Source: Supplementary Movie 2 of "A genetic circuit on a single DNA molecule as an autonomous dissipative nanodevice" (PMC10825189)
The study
The authors fix single DNA molecules to the surface of a microfluidic channel, flow E. coli cell lysate over them to drive transcription and translation outside cells, and use TIRF microscopy to look for newly made proteins at the DNA.

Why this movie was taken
It is the comparison for a circuit with activator and repressor genes on the same DNA. The DNA encodes T7 RNA polymerase fused to HaloTag (HT-T7 RNAP), which can drive a downstream repressor-GFP gene; the repressor targets the promoter of HT-T7 RNAP. Here the repressor is monomeric Cro (mCro), chosen as a reference for weak or no negative feedback, instead of the strong dimeric dCro. There are no cells in view. Left, gray: DNA labelled with Atto488 nucleotides. Right, magenta: HT-T7 RNAP, seen with a far-red dye that lights up on binding HaloTag. Both panels show the same field. Steady flow renews the lysate; 34 °C. One image per colour every 4 s; the clock (h:min:s) runs from 0:00:00 to 1:13:12. Scale bar 2 µm.

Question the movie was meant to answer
Does HT-T7 RNAP signal appear at the DNA positions, when, and how does it change over time at each one?

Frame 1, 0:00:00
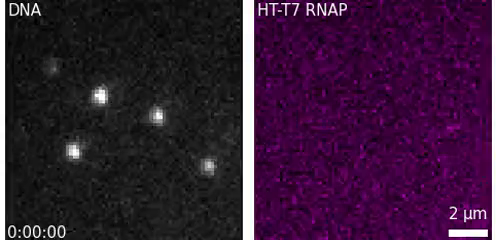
Each surface-fixed DNA molecule is a small gene circuit working outside any cell. The flowing lysate supplies E. coli RNA polymerase, ribosomes, tRNAs and energy; the host polymerase probably transcribes the HT-T7 RNAP gene, and ribosomes translate the mRNA while it is still being made. New T7 RNAP can then transcribe the repressor-GFP gene. Strong dimeric Cro would shut the first promoter, closing a negative feedback loop, but monomeric Cro should grip its operator poorly, so HT-T7 RNAP synthesis should run with little restraint.

HT-T7 RNAP could light up at its own gene in two ways: as a nascent chain, with HaloTag folded and dye-bound while ribosome, mRNA and polymerase still tether it to the DNA, or as finished enzyme bound to its T7 promoter or transcribing. Finished protein that escapes should be carried off by the flow, so this movie tests how often and how long each DNA holds its product.

At the start, the templates are in place but no product is detectable: Atto488 marks five separate DNA positions, one much dimmer, perhaps from fewer labelled nucleotides, while the HT-T7 RNAP channel shows only noise, with no spot at any of them. Expression has either not begun or not yet yielded dye-bound protein held at the DNA.

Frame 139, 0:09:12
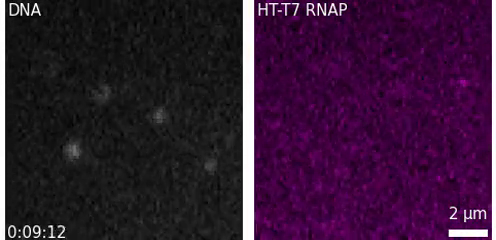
None of the five DNAs yet holds HT-T7 RNAP, so nine minutes of flowing lysate have produced no sign of expression at these templates. They may be silent, or making protein that leaves too fast or is too scarce to register; this view cannot separate these.

HT-T7 RNAP-channel signal does appear, but off the DNAs. A site 1.3 µm from the rightmost DNA is lit within the first minute, stays on with short gaps until about 4:30 and returns around 6:00 to 6:24; a second site, far from any DNA, lights at 7:28 and is still faintly on. The first comes so early that dye or lysate material stuck to the surface is likelier than new fusion protein, unless flow began well before the clock. An unlabelled template remains possible.

The DNAs fade in place, so Atto488 bleaching, rather than template loss, is the likelier cause; the dim fifth DNA is now barely detectable. The upper DNA, its neighbour, drops about sixfold within seconds at 0:48, brightens for only about 20 s from 3:04 and dims again. Its neighbours do not drop with it, so focus is not the cause; the tethered molecule may move within the shallow TIRF field, or its dyes may switch off and on.

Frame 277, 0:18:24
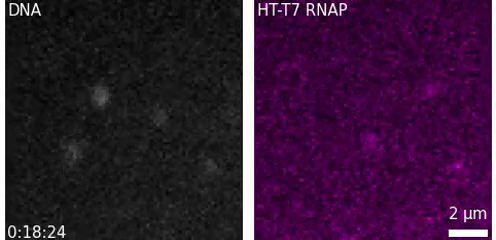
Three of the circuits now give their first plausible signs of expression. The dim fifth DNA holds weak HT-T7 RNAP for about a minute from 14:08; the upper DNA beside it holds a brighter spot for about 25 s from 15:44 and again from 16:48; and the rightmost DNA is occupied without a break from 16:16 to 17:04, then again with gaps from 17:52. Each spot lies on its own DNA position. These may be nascent HaloTag chains still tethered to the gene, or finished polymerase bound to its T7 promoter. Chance sticking is not excluded, though the longer returns at the rightmost DNA make it least likely there. The in-between DNA, which lies between the upper and rightmost ones, and the lower-left DNA show no match.

Most HT-T7 RNAP still appears elsewhere. Many spots last one view, with a bright cluster at 15:20, like labelled product from DNA upstream landing and washing away. Two others, 0.7 µm from the in-between DNA and 0.9 µm from the lower-left one, stay for two minutes or more, to 16:40 and 16:00. Product can therefore stick beside a template for minutes, and duration alone does not prove expression.

The upper DNA is brighter than at 9:12 while its neighbours are not, which neither bleaching nor focus explains; its tether may sit differently in the TIRF field.

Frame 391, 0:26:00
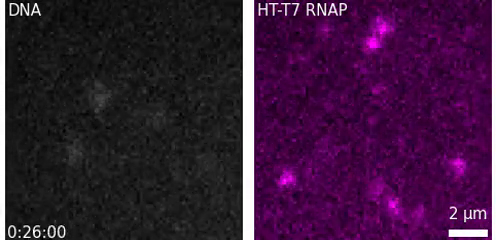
The rightmost DNA now looks like an active template, because it holds HT-T7 RNAP almost continuously. Signal is present in about 85% of moments sampled 8 s apart and never missing for more than about 16 s, although its strength flickers; the losses at 22:08 and 24:48 are such gaps, and at 19:44 the signal is weak rather than absent. T7 RNAP alone is 883 residues long [PMC4299498], so a fresh fusion chain could hardly be made within one gap. Probably the same tethered molecules swing in and out of the shallow TIRF field, or finished enzyme rebinds its T7 promoter.

The other four DNAs hold no lasting signal. Free polymerase should visit all intact promoters, so occupancy of one DNA weakly favours local synthesis. It fits weak mCro repression but cannot prove it, since the repressor is not imaged.

Off-DNA spots continue and culminate in a bright scatter at 26:00, probably product from upstream. A site 0.8 to 0.9 µm from the lower-left DNA, occupied near 15 minutes, is lit again from 24:32, so recurrence also happens off the DNAs.

All visible DNAs blur together at 22:08 and 26:00. The rightmost DNA loses its product at the first blur but is bright at the second, so focus explains at most part of its flicker.

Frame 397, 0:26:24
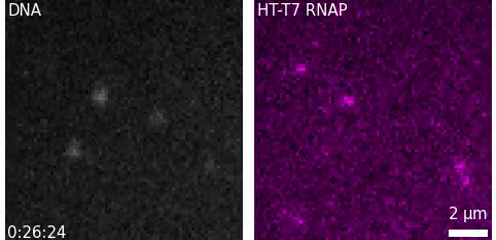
The rightmost DNA keeps holding HT-T7 RNAP, and the fifth and upper DNAs join it. The rightmost almost loses its spot at 26:08, regains it by 26:16 and still has it at 26:24, again too short a gap for a fresh chain of this size. All visible DNAs are badly blurred at 26:08, so defocus may account for much of the loss, although an off-DNA spot stays bright through it. Tethered chains swinging in and out of the TIRF field, or finished polymerase rebinding, could supply the rest.

The dim fifth DNA has bleached out of sight, but a spot appears exactly at its starting position, faint at 26:16 and clear at 26:24. It held weak signal near 14 to 15 minutes and briefly at 25:44, so a still-attached, expressing template is a reasonable reading. The upper DNA gains a compact, fainter spot by 26:24, its third episode after 15:44 and 16:48. Three templates may therefore be active, though single brief visits could be chance. The in-between and lower-left DNAs show no clear signal.

The bright off-DNA scatter of 26:00 mostly clears within seconds, as brief surface sticking would. The DNAs sharpen together by 26:24, confirming the focus shift.

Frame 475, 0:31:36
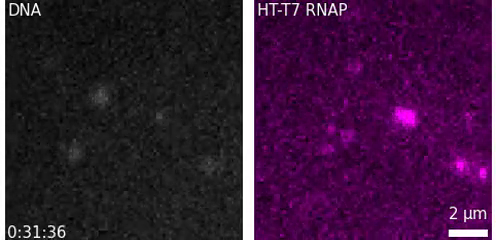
The circuit now shows separate, minutes-long loads that differ from one DNA to the next. The fifth DNA gathers HT-T7 RNAP from 26:24, is bright from about 27:45 to 29:15, and is largely empty by 30:10. The in-between DNA, silent until now, first flickers on at 28:40, builds up from 29:04 to 29:44 and, after two single-view losses, is bright and broad by 31:36. A rise over about 40 s suggests several molecules appearing close together, such as successive ribosomes on one mRNA each exposing a folded HaloTag while still tethered to the gene. Several enzymes transcribing the repressor gene would look similar.

The upper DNA holds a modest load until 27:12 and again from 27:52 to 30:56, then is empty at 31:36. Chance visits are an unlikely source of such long occupancy. If HaloTag is made first, as the name suggests, slow translation of the long polymerase part behind it would hold the signal at the gene for minutes.

The rightmost DNA is occupied most of the time, its losses at 28:08 and 29:04 lasting only moments. The lower-left DNA has only doubtful faint signal; a spot near it at 28:08 misses it by most of a micrometre.

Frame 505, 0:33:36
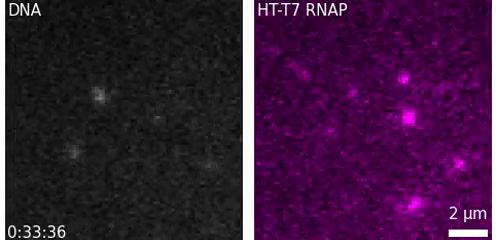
Two of the gene circuits, the rightmost DNA and the in-between DNA, go on holding HT-T7 RNAP, so product stays at both templates for minutes. The in-between DNA's signal becomes more compact by 32:16, so some molecules may have left or drawn closer together, but it stays strong except for one momentary loss at 33:20. The recovery within seconds is too fast for a new long fusion chain; chains still tethered by mRNA, or a rebinding polymerase, fit better. The rightmost DNA's signal swings widely over the same period, probably for similar reasons. Focus alone is a poor explanation, since a spot 2 µm from the in-between DNA, matching no DNA, stays bright from 32:56 to 33:36. It may be surface-stuck product or an unlabelled template.

The fifth DNA, largely empty at 31:36, takes up HT-T7 RNAP again, flickering from 32:00 and clear at 32:32 and 32:56. This second load at the same template makes chance landing less likely there.

The upper DNA, empty since about 31 minutes, regains its load abruptly at 33:28 and keeps it at 33:36. The lower-left DNA has only faint, intermittent signal up to 32:16 and shows no sustained expression.

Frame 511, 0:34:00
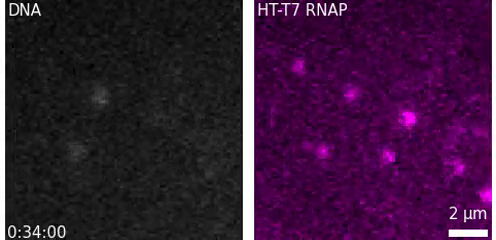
All five circuits carry HT-T7 RNAP together for the first time, at 34:00. At least two other spots lie off the DNAs, but chance landing alone is a poor explanation for five simultaneous matches.

The in-between DNA keeps its product throughout. The upper and fifth DNAs hold fainter signal, the upper in every view since 33:28, so its match at 33:36 was not a momentary visit; the fifth is missing only at 33:44. The lower-left DNA shows a faint trace at 33:44, nothing at 33:52 and its first clear spot only at 34:00; one view cannot establish expression there. The rightmost DNA brightens at 33:44 while the in-between DNA dims, then the pattern reverses at 33:52. Such opposite changes argue against focus alone and probably reflect separate tethered chains moving in the TIRF field, or enzymes exchanging at each DNA.

Shared occupancy weakens the case for local synthesis, because free polymerase could visit several T7 promoters, though overlapping bursts remain possible. Several off-DNA spots last only one view, consistent with brief surface sticking.

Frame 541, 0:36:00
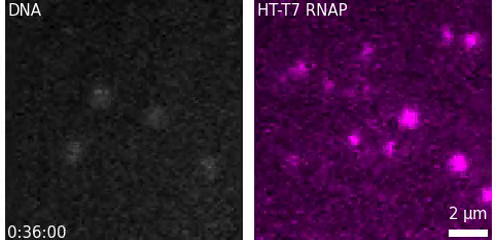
Four of the five circuits retain HT-T7 RNAP, and only the lower-left one loses it. The in-between DNA stays bright in every view. The rightmost weakens around 34:56 to 35:20, then is bright again by 35:44, and both are broad at 36:00. Several molecules have probably accumulated at each, as nascent chains on tethered mRNAs or as polymerases on the repressor gene.

The upper DNA's signal declines by about half or more from its 34:00 level but stays above background in every view, so part of its small load leaves, bleaches or moves out of the TIRF field while some is held. The fifth DNA is occupied in every view too, fluctuating strongly and brightest at 35:44, although its DNA label can no longer be seen.

The lower-left DNA's match is gone by 34:24, so the five-way occupancy of 34:00 was brief and says little about shared polymerase. Sustained signal at some DNAs and not at another again leans toward local synthesis, and continued occupancy is compatible with weak mCro repression.

Spots close beside the in-between DNA at 34:56 and 35:44 are each gone by the next view, like transient sticking. A spot almost 2 µm from it persists from 35:04, as does another at the field edge beyond the rightmost DNA; neither matches a starting DNA.

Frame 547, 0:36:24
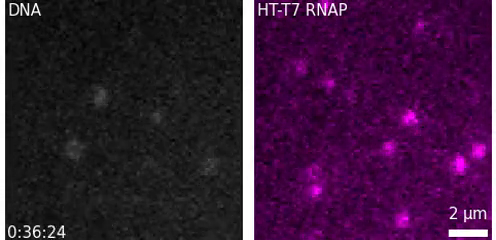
The in-between and rightmost circuits keep strong HT-T7 RNAP signals, and the upper and fifth ones keep weaker loads. The rightmost DNA dims a little at 36:08 while the in-between DNA stays bright, and it recovers by 36:16. Eight seconds is probably too short to build a new fusion chain, so tethered chains shifting in the TIRF field, or enzyme rebinding, fit better. Both signals are broad at 36:16 and narrower by 36:24, most clearly at the in-between DNA. Some molecules may have been released or may have bleached, though this could also be another brief fluctuation. There is no sign yet of either gene shutting off.

The upper DNA's signal is faint but steady across all four moments, and the fifth DNA is dimmer at 36:16 and brighter again at 36:24. The lower-left has none; nearby spots miss it by roughly a micrometre.

One site almost 2 µm from the in-between DNA is occupied in every view, yet no DNA was seen there at the start, so firmly stuck product is the simplest reading. The site beyond the rightmost DNA empties by 36:24, also as stuck product would. Several other spots last one view, like passing product.

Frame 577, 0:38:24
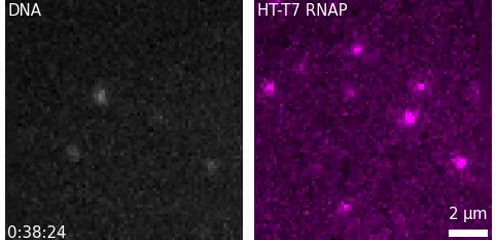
The in-between circuit stays heavily loaded: its HT-T7 RNAP is bright again by 36:48 and barely lower at 38:24, so the narrowing at 36:24 was a fluctuation rather than lasting release. Occupancy here has lasted nine minutes, with brief gaps, perhaps because new chains replace released ones or because stalled chains or bound enzyme persist. The rightmost DNA also holds product throughout, dimming at 38:08 and recovering by 38:24 while its neighbour barely changes. Neither gene shows shut-off, as weak mCro repression would allow.

The upper DNA, never empty since 33:28, doubles its faint signal at 37:04 and then settles back toward its earlier level by 38:08. An increase within seconds is more likely a small load swinging toward the surface, or one extra molecule binding, than a new burst of synthesis. The lower-left DNA has only a faint match at 37:44.

The fifth DNA flickers between almost nothing at 37:04 and a bright spot at 37:44, so its small load probably moves in depth. The unmarked site near the in-between DNA is empty from 37:04, after about two minutes, favouring stuck product that let go.

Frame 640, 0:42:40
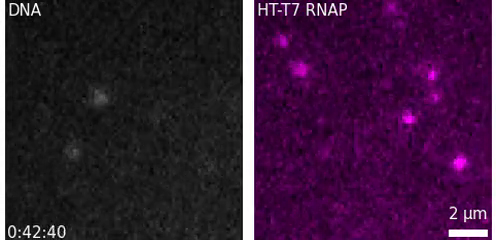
The upper circuit empties while three others keep their HT-T7 RNAP and the lower-left one starts to hold a little. After more than seven minutes of unbroken occupancy, the upper DNA loses its signal within about 20 s just after 40:32 and stays empty to 42:40. Its Atto488 spot remains, so the template is still attached. So sudden a loss fits release of the last one or few molecules, bleaching of their dyes, or detachment of the mRNA that carried them; it need not mean that mCro shut the promoter.

The in-between and rightmost DNAs stay loaded in every view. Their apparent peaks, near 40:32 and 39:44, and the rightmost DNA's dip at 41:52 are momentary swings around fairly steady levels, so they need not mark chains gained and released.

The lower-left DNA carries faint signal on and off from 39:12, and almost continuously from about 40:30, still present at 42:40. One or few chains may now be held there. The smear at 41:52 includes a separate spot about 0.9 µm away, so it is not a clear burst.

The fifth DNA remains occupied in every view. A spot 1.9 µm from the in-between DNA is on from 40:08 although no DNA was seen there, so stuck product can last for minutes.

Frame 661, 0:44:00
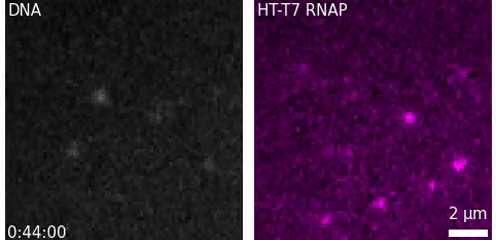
The in-between and rightmost circuits hold HT-T7 RNAP in every view, and neither gene shows sign of shutting off. Both are bright at 43:04; the rightmost DNA dims briefly at 43:28, and the in-between DNA is somewhat smaller by 43:44. Such swings within seconds probably reflect tethered chains shifting in the TIRF field, some release, or enzyme rebinding. A focus dip at 43:20 blurs the DNAs, yet both spots stay bright.

The lower-left DNA goes on carrying weak signal to 43:28, then is close to background by 43:44 to 44:00, as expected for one or two chains at a gene that is barely active. The upper DNA regains a faint load at 43:28, less than three minutes after it emptied, and traces remain to 44:00, so this template is not dead.

The fifth DNA is occupied until 43:44 and weak at 44:00. An unmarked spot almost 2 µm from the in-between DNA persists; it lies on the opposite side from the one that let go near 37 minutes, and no DNA was seen there, so it is probably stuck product. Another off-DNA spot lasts from 43:20 for tens of seconds. Surface sticking can therefore outlast the flickers at the templates.

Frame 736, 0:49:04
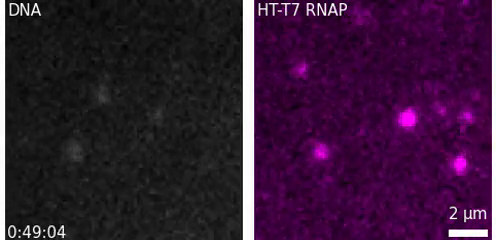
The lower-left circuit turns from doubtful to steady: its signal roughly triples between 44:24 and 44:48 and then stays at the DNA in every view, stronger by 48 to 49 minutes. More than four minutes of presence at this level outgrows one or two chains, so several nascent chains have probably gathered on mRNA at the gene. It smears at 46:32 and is compact again by 48:08, as tethered chains shifting about would; bound polymerase remains an alternative.

The in-between DNA's load is back to its broad state by 49:04 after being small at 44:00. The rightmost DNA stays occupied although its own label is almost lost, which supports Atto488 bleaching with the template still attached. None of the three shows shut-off, as weak mCro repression would allow.

The upper DNA continues its small load, clear at 44:48, until about 45:28, and is then almost empty. Freely shared polymerase should visit it as readily as the others, so its emptiness beside three steady neighbours favours local differences in synthesis, unless its T7 promoter is damaged.

The fifth DNA is occupied in every view and gains signal after 48 minutes, whereas most off-DNA spots come and go; the one almost 2 µm from the in-between DNA vanishes after 45:36.

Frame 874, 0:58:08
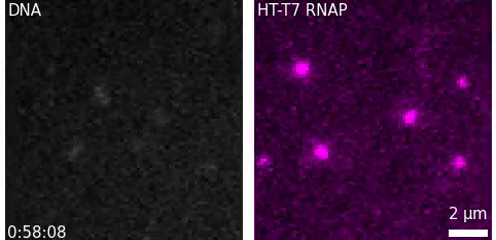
The lower-left, in-between, rightmost and fifth circuits hold HT-T7 RNAP in every view, so nine more minutes bring no sign of shut-off at any of them, as weak mCro repression would allow. Their slower changes are independent: the lower-left gains signal by about 55 minutes and again from 56:30, the rightmost is weaker from about 56 minutes, and the in-between is lower from about 53 to 56 minutes and broad again after 57. Loss and replacement of nascent chains would produce this, as would exchange of bound polymerase.

The biggest change is at the fifth DNA, whose label bleached long ago. Its variable, modest load grows to a broad, bright and steady one by about 52:30, and this lasts to 58:08. One stuck molecule should not grow like this, so several chains have probably gathered on the gene; accumulating aggregate remains possible.

The upper DNA has another on-off episode, with a load from about 49:20 to 52:24, brightest near 50:30, and a fainter one from 53:12 to 54:48, then is empty at 55:12. It still hosts loads lasting minutes, so a damaged T7 promoter is not needed to explain its quiet periods. Its switching, while its neighbours stay occupied in the same lysate, suggests few molecules at a time.

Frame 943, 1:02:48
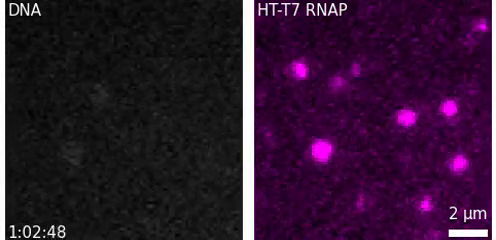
Expression, or at least retention of its product, continues past an hour: the lower-left, in-between, rightmost and fifth DNAs hold HT-T7 RNAP in every view. The mCro circuit still shows no shut-off at these four, as expected for weak repression, although long-lived stalled complexes would look the same.

The rightmost DNA's signal broadens at 0:58:56, 1:00:32 and 1:02:48, each time the DNAs blur. The heavily loaded sites tend to swell together at such moments, so focus explains part of these swings and they should not all be read as chains gained or lost. It is not the whole story, since the lower-left signal is strong at 1:01:20 while the rightmost one is smaller.

The upper DNA has a weak load between 59:44 and about 1:01:12, in most samples but never strong, probably one or few molecules. Nearby spots at 1:02:48 miss it by almost a micrometre.

Several off-DNA spots appear together by 1:02:48. One, about 2 µm from the in-between DNA, rivals the templates after being absent 48 seconds earlier, so it is probably an arriving cluster of product rather than local synthesis.

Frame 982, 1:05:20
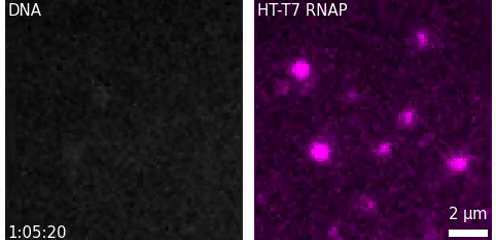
The lower-left, in-between, rightmost and fifth circuits still hold HT-T7 RNAP in every view, but the in-between DNA loses part of its load. Its signal is strong at 1:04:08, smaller by 1:04:32 and still small at 1:05:20. Meanwhile the lower-left stays bright, and the rightmost and fifth DNAs dip slightly at 1:04:32 and recover. The DNAs are blurred at 1:05:20, when loaded spots usually swell, so focus cannot explain so local a loss; some nascent chains or bound enzymes have probably left or bleached, or moved higher in the TIRF field. Since this DNA has shrunk and refilled before, mCro shut-off need not be invoked.

The upper DNA gains a small load from 1:04:40, repeatedly visible to 1:05:20, perhaps a single chain or visiting enzyme at first.

The cluster about 2 µm from the in-between DNA is gone by 1:03:12, supporting product that landed and washed away. Another unmarked spot, between that site and the scale bar, lasts from 1:02:24 to 1:04:08. Stuck product can thus stay well over a minute, so residence time alone cannot identify a template.

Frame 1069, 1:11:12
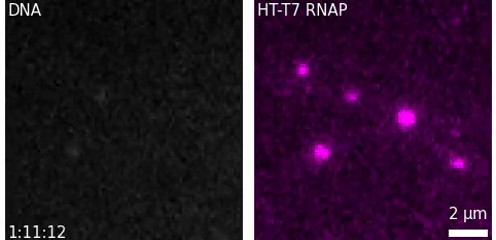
The in-between circuit regains its load and the usually quiet upper one reaches its strongest yet, so HT-T7 RNAP sits at all five DNAs. The in-between DNA recovers by about 1:05:50, a dip of under two minutes, and is broad at 1:09:20 and 1:11:12, interrupted by a brief drop around 1:10:10. Blurred DNA may inflate the 1:09:20 value, but at 1:11:12 focus is sharper and its neighbours are smaller. The earlier loss was therefore not lasting mCro shut-off.

The upper DNA flashes bright at 1:05:36, holds a modest load until 1:08:16, then roughly triples or more to its strongest signal within about 16 s and peaks near 1:09. It declines afterwards but keeps a clear load to 1:11:12. A step this fast cannot be several chains being built from scratch. Chains already tethered may have swung toward the surface, several HaloTags on one mRNA may have become visible together, or preformed polymerase may have bound. Release, bleaching or motion could all cause the slower decline.

The rightmost, lower-left and fifth DNAs stay occupied, and their smaller spots at 1:11:12 coincide with sharper focus, so they need not have lost product. Few off-DNA spots remain at 1:11:12, so retention is now largely confined to DNA sites.

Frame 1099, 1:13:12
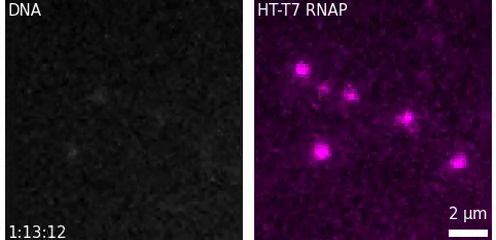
The mCro circuits reach the end of the movie still holding HT-T7 RNAP at all five DNAs, with no lasting shut-off at the four heavily loaded ones. The in-between DNA's drop at 1:11:52 lasts only seconds: its signal is as large before and after it, so tethered chains dipping out of the TIRF field explain it better than release. It ends smaller in the last two views, too briefly to call a loss. The lower-left, rightmost and fifth DNAs stay bright, with swings within seconds.

The upper DNA weakens by about a third to 1:12:16, brightens by 1:12:48 and ends well loaded, so its latest episode is not over.

A new spot between the upper and fifth DNAs, like others near the field edges, is probably product landing briefly.

Overall, signal at the DNAs began sporadically around 14 to 16 minutes, then persisted from different times on different DNAs, while the upper one kept loading and emptying before its final long episode. That suits local, bursty expression under weak repression, but bound or stalled complexes remain possible, and because the repressor is not imaged only comparison with dCro can test the feedback.

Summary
Surface-fixed DNA molecules direct synthesis of HT-T7 RNAP in flowing lysate. E. coli polymerase probably transcribes the gene, and ribosomes translate it nearby; in dense DNA layers on a chip, nascent RNA, ribosomes and protein likewise gather at the DNA [PMC8023806]. Product is seen at a DNA only while held there, as a chain tethered through its ribosome and mRNA or as finished polymerase bound to DNA.

No product is visible at 0:00:00. First matches are the dim fifth DNA at 14:08, the upper DNA beside it at 15:44 and the rightmost at 16:16. The rightmost is held almost continuously from about 18 min, with gaps of seconds, the in-between DNA from about 29 min, and the lower-left weakly from about 39 min and clearly from 44:32. The fifth DNA has a load from about 26 to 30 min, another from 32 min on, and a heavy one from about 52 min, long after its Atto488 faded. The upper DNA loads and empties in episodes of minutes until a final one from 1:04:40. All five hold product at 1:13:12.

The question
The movie answers this clearly for presence and timing, only partly for cause. HT-T7 RNAP appears at all five DNA positions, within about 0.1 µm: two clear matches at 31:36, five at 34:00, four at 58:08 without the upper, and five at 1:13:12. Sustained loading starts tens of minutes apart. Four DNAs then accumulate product and show no lasting shut-off, as weak mCro repression predicts; late loads saturate the display, so they cannot be ranked. Many swings within seconds are motion in the TIRF field or focus, not synthesis and release. Spots also stick off the DNAs, up to about five and a half minutes at one site, so single matches are weak evidence and growing, long-lasting loads are strong. Repressor is not imaged. In the paper's dCro movie one DNA empties for minutes between loads while the other accumulates, so accumulation alone does not distinguish the two repressors.

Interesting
1. The upper DNA loads and unloads under the weak repressor: occupied without a break from 33:28 to 40:40, it then empties within about 20 s while its label remains. Pulses of minutes may thus arise without strong feedback, from rare initiation and few chains. The episode is certain, the cause not; bleaching of one or few dyes would also end it. Image mRNA and repressor-GFP together, and compare pulse lengths on many mCro and dCro DNAs.

2. Templates begin to hold product at widely different times in shared lysate. That the sites differ is fairly certain; the cause is not. Rare promoter activation, DNA damage or chance capture of polymerase could explain it. Label brightness does not: the lower-left DNA starts about as bright as the upper one yet becomes heavily loaded. Delete the T7 promoter or add puromycin to separate bound enzyme from tethered chains.

3. Bright off-DNA spots fall from about three to five per view at 24 to 45 min to about one in the last minutes, with a brief rise near 1:05, while the DNAs stay loaded. The background haze also falls by about a third from its peak, so less product or dye may be arriving, or the surface may have lost sticking sites. Confidence is moderate for the trend, low for the cause. Flow purified, dye-labelled HT-T7 RNAP over fresh and used surfaces.

